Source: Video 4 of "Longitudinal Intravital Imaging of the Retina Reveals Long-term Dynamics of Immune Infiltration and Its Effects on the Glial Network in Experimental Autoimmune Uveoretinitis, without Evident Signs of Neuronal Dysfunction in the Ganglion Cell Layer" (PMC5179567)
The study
The authors use two-photon microscopy through the pupil of living, isoflurane-anaesthetised mice to image the same retinas repeatedly during uveoretinitis, induced by immunisation with IRBP peptide 1–20, and study immune cells, glia and neuronal calcium.

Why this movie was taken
It is part of the description of peripheral phagocyte behaviour. The mouse is a LysM tdRFP reporter, 21 days after immunisation (peak of disease). Red: tdRFP in LysM+ cells (macrophages, monocytes, neutrophils). Blue: autofluorescence, mainly retinol in the retinal pigment epithelium; blood vessels and the optic nerve head do not fluoresce and appear as shadows. Single panel, 3D volumes of about 1,400 × 1,400 × 300 µm (z-step 6 µm) shown as flat images. The caption states one volume per minute over 20 min, but this file has 5 frames with a printed clock running from 0 to 8 min, so probably 2 min apart. Scale bar 300 µm.

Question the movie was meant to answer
Where are LysM+ cells in the retina at this stage, and do they move over minutes, and if so how far and in which direction?

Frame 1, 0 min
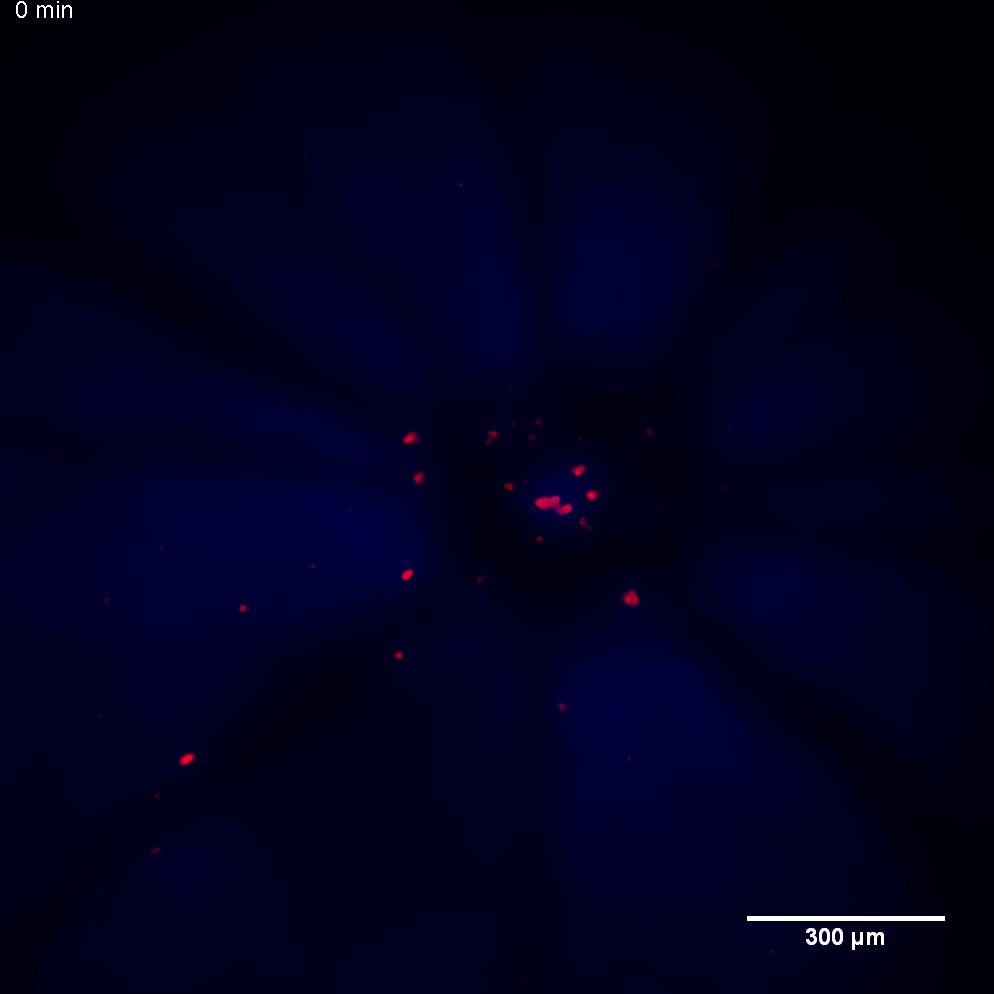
The healthy retina is closed to most circulating leukocytes: tight junctions seal its vessel endothelium and the retinal pigment epithelium (RPE) beneath the photoreceptors, while microglia do the resident surveillance. Immunisation with IRBP peptide primes T cells against a photoreceptor protein. In this model these are known to breach the barrier and recruit monocytes and neutrophils, which damage tissue through cytokines and oxidants. LysM-driven tdRFP marks these myeloid cells but cannot by itself separate neutrophils from monocytes or macrophages.

At day 21 the LysM+ cells are sparse and unevenly placed. RPE retinol provides the backdrop, against which the large vessels stand out as shadows radiating from the dark optic nerve head. The densest group, including several touching cells, sits over the disc centre, with others around its margin. Only scattered cells lie farther out, one bright one beside a vessel shadow. This fits entry or retention around the disc and its large vessels, though a flattened volume cannot show whether a cell is inside a vessel, in the tissue or in the vitreous above. Most bright cells are compact, rounded or slightly elongated, a shape compatible with either crawling or resting. The coming minutes will test which cells migrate, how far, and whether toward or away from the disc.

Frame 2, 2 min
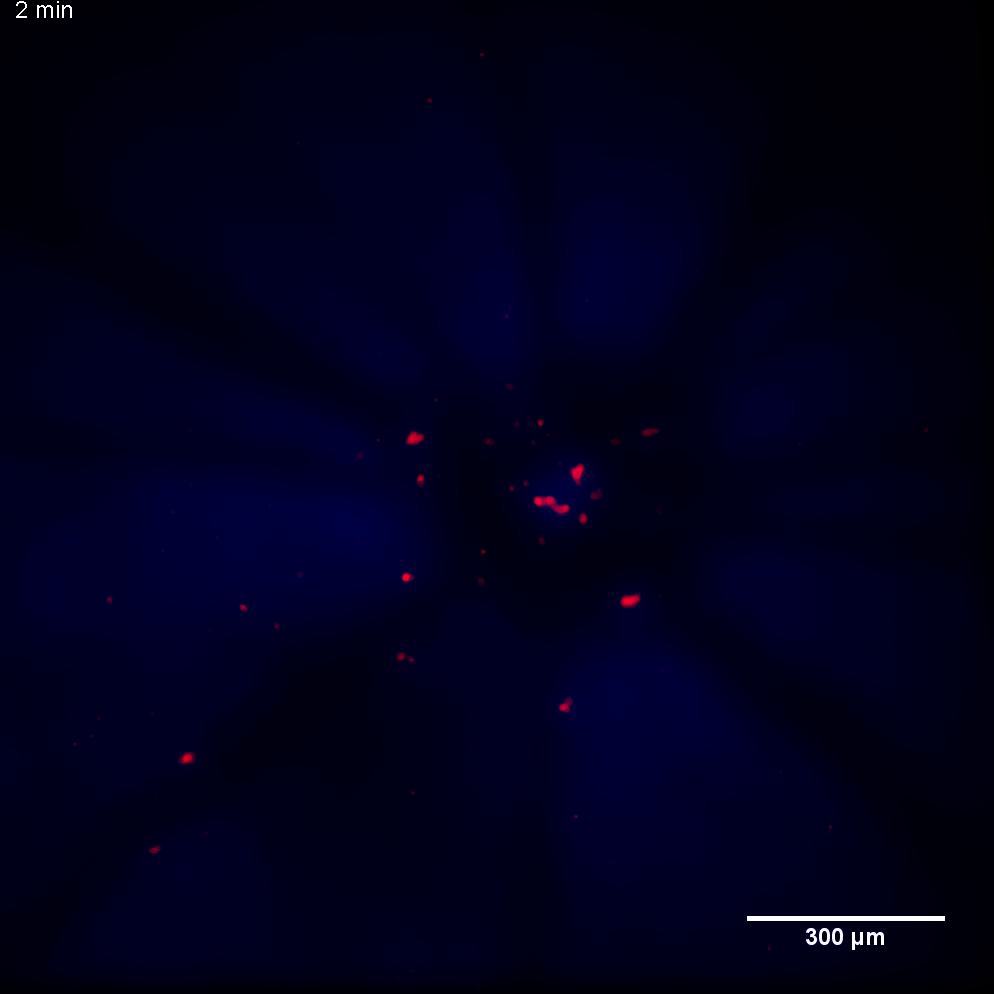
Most LysM+ cells hold their positions over these two minutes, so they are neither being carried by blood nor migrating far. The bright cells around the disc, and the one beside the distant vessel shadow, shift by about 6 µm or less, well under a cell length, with no shared direction toward or away from the disc. Such small shifts are not unusual for this tissue: in endotoxin-inflamed mouse retina, immune cells moved about 16 µm in 100 s at 6 h but under 5 µm at 24 h, when they were most numerous (PMC7556865). One faint peripheral spot may be an exception, about 22 µm farther from the disc, if it is the same object.

Staying put does not mean inactive. One cell over the disc becomes wedge-shaped, the large cell at the disc's lower margin goes from rounded to elongated, and the touching group thins into a clearer three-lobed chain without lengthening. This could reflect actin-driven probing while cells remain adherent or confined, although eye movement during a stack could also distort outlines. A disc cell dims while others brighten, which could mean a change in depth rather than in reporter expression. Faint spots seen in only one frame could be circulating cells or noise.

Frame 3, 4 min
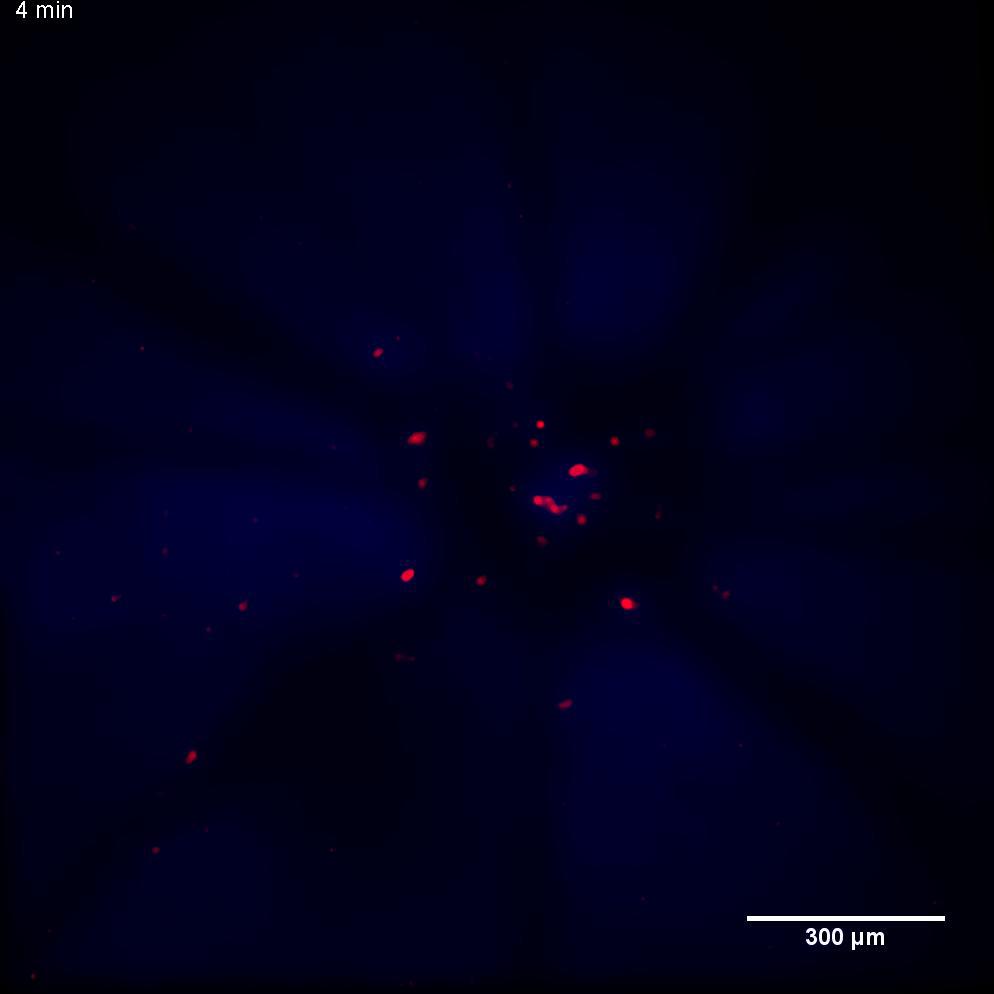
The LysM+ population stays largely anchored for a second interval, which favours adhesion or confinement over migration through the retina. The touching group over the disc and the bright cells around its margin can all be found again. The cell beside the distant vessel shadow and three others on the same side of the disc shift about 3 to 8 µm toward it, while the RPE backdrop holds still. Other cells on that side do not follow, so this could be slow crawling or a depth-dependent remnant of eye motion. The faint peripheral spot is about 7 µm farther out.

Outlines keep changing without large displacement: the wedge-shaped disc cell becomes oval, and the elongated cell at the disc's lower margin rounds up again. Such reversals fit protrusion and retraction in place, but they also make eye movement during the stack harder to exclude.

One distinct cell now appears well outside the disc, with no obvious source nearby two minutes earlier, and a fainter pair becomes visible across the disc from it. They may have arrested from the blood or entered the sampled depth; only persistence would support arrest. Several faint cells around the disc brighten where they sit while others dim, so these probably reflect changes in focus or depth, not new arrivals.

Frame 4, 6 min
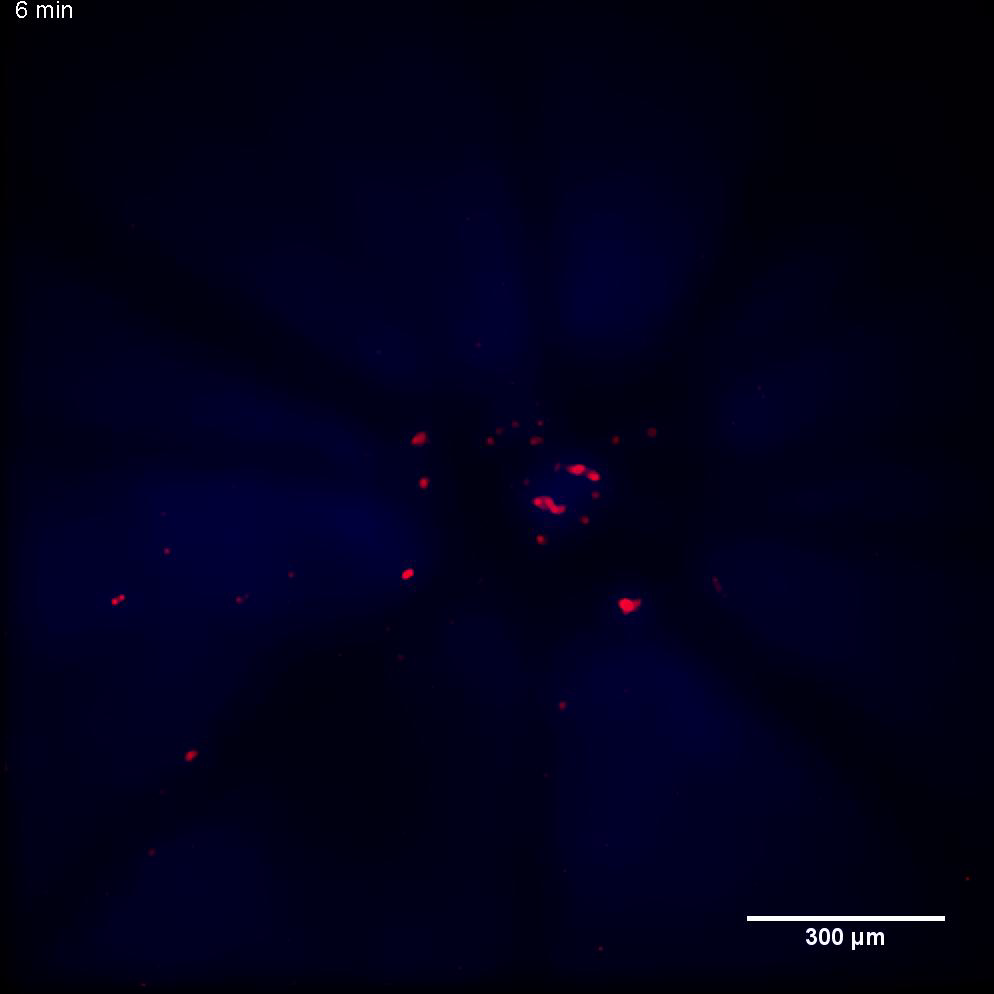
The LysM+ cells remain largely anchored for a third interval, so over six minutes adhesion or confinement still explains them better than migration through the retina. The chain over the disc, the bright cells around its margin and the cell beside the distant vessel shadow stay within a cell length of their places, with no common heading. The faint peripheral spot moves another 8 µm or so outward, so it may be a slow crawler.

The large cell at the disc's lower margin broadens and gains a blunt side projection. Two cells far from the disc now look double, each with lobes about 12 µm apart along the same axis, and the projection points within about 15° of that axis. Eye movement while those depths were scanned could explain all three, although cells between them stay single; a protrusion or an overlapping neighbour remains possible. This weakens shape change as evidence of probing. Beside the oval disc cell, a faint smear becomes a distinct spot, more likely a neighbour coming into focus than a division.

One of the doubled far cells, faint until now, brightens more than threefold almost in place, which fits a change of depth better than arrival. Outside the disc, the cell that was distinct at 4 min falls to the limit of detection. It may have changed depth or left, so a single sighting does not establish arrest. The faint pair across the disc is now a single streak.

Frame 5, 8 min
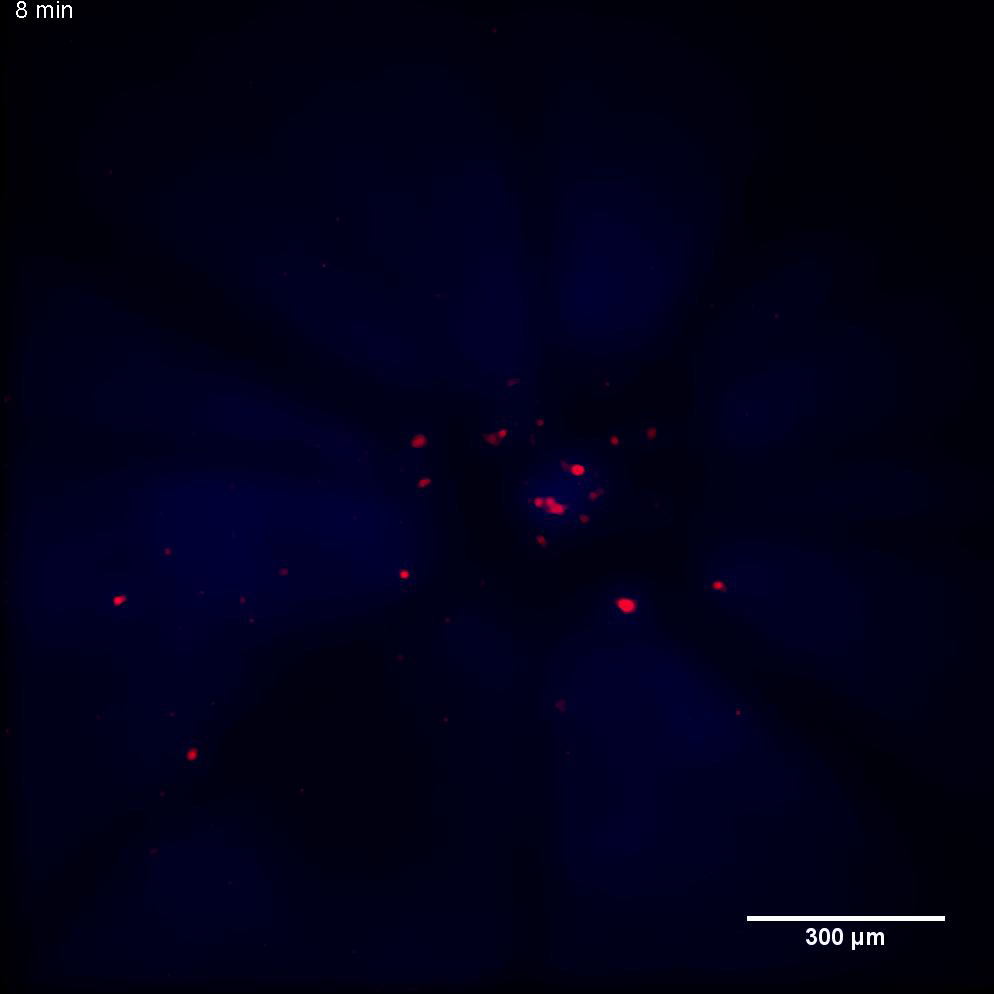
The LysM+ population completes eight minutes largely in place, which strengthens the case for adhesion or confinement. The bright cells around the disc and beside the distant vessel shadow again shift by less than a cell length, with no common heading. The faint peripheral spot moves about 11 µm farther from the disc, bringing its path to about 25 µm since 2 min in nearly one direction. It is dim, so its identity rests on proximity, but it is the best candidate for a crawling cell.

The large cell at the disc's lower margin loses its side projection and becomes a compact oval. Retraction is possible, but the far cells that looked double no longer do, so eye movement probably explains at least some shape changes. Over the disc, the chain is still continuous with three lobes, probably separate touching cells, but it has shortened from about 60 to 50 µm since the start, as if the cells had packed closer or an end cell had left the sampled depth. The spot beside the oval cell disappears.

Outside the disc, the faint streak seen at 6 min becomes a bright, compact cell at nearly the same spot. Having been faintly present since 4 min, it could be a newly arrested cell settling or one shifting in depth. The separate cell that was distinct at 4 min, on the other side of the disc, is still missing. At the disc's upper margin a two-lobed group brightens again where one was visible at 0 min, which favours depth over arrival. Slow migration over hours remains untested.

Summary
IRBP-primed T cells are known to open the blood–retina barrier and recruit myeloid cells. At day 21, LysM+ cells are concentrated over the optic nerve head and around its margin, with fewer farther out. From 0 to 8 min most recognisable cells stay near their starting places, which fits adhesion or confinement. The touching group over the disc persists throughout, though it shortens from about 60 to 50 µm. A few peripheral cells shift slowly, and one faint spot may travel farther.

Outlines vary, including a side projection at the lower disc margin at 6 min that is gone at 8 min. Two far cells look double at 6 min along nearly the same axis as that projection, so eye motion probably contributes and active probing is not established.

Outside the disc, one cell is distinct only at 4 min. A different one, across the disc, is faint from 4 min and bright at 8 min. Arrival, arrest and a depth change all remain possible.

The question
Partly answered. All five frames show LysM+ cells gathered over and around the disc, with scattered peripheral cells, some beside vessel shadows. Flattening hides whether they lie in vessels, retina or vitreous. A few largely static LysM+ cells sit around the disc even in healthy mice (PMC4336748), so not every disc cell need be an infiltrator.

Comparing 0 with 8 min, most trackable cells move about 2 to 14 µm, and one far peripheral cell moves about 18 µm toward the disc. A faint spot moves about 25 µm away from it between 2 and 8 min. Several cells on one side drift toward the disc, mostly before 6 min, while neighbours there do not, so there is no population-wide heading. The RPE backdrop barely moves, but cells lie at other depths, so residual eye motion could contribute. Two-minute sampling could miss fast cells, and eight minutes cannot exclude slow migration over hours.

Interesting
1. The faint peripheral spot moves in nearly one direction from 2 to 8 min, about 4 µm/min, and may have come from a spot seen at 0 min. It could be a crawling minority cell. Confidence is low to moderate, because identity rests on proximity. Faster, smaller stacks with labelled vessels would test crawling and its location.

2. The touching group over the disc stays together for 8 min. The cells could share an adhesive niche, or be held in vitreous or vessel remnants there. Persistence is clear, the cause is a guess. Depth-resolved stacks, vessel dye and later histology with Ly6G and monocyte/macrophage markers would locate and identify them.

3. Several cells around the disc dim and brighten at fixed positions, while pinpoint spots elsewhere appear once. The first probably reflects depth sampling: the RPE signal falls by about a fifth over 8 min, but total tdRFP does not, so general bleaching of the reporter is unlikely. The second could be circulating cells or noise. Confidence is low. Finer z-steps with a stable reference label, and fast single-plane imaging of dye-filled vessels, would separate these.

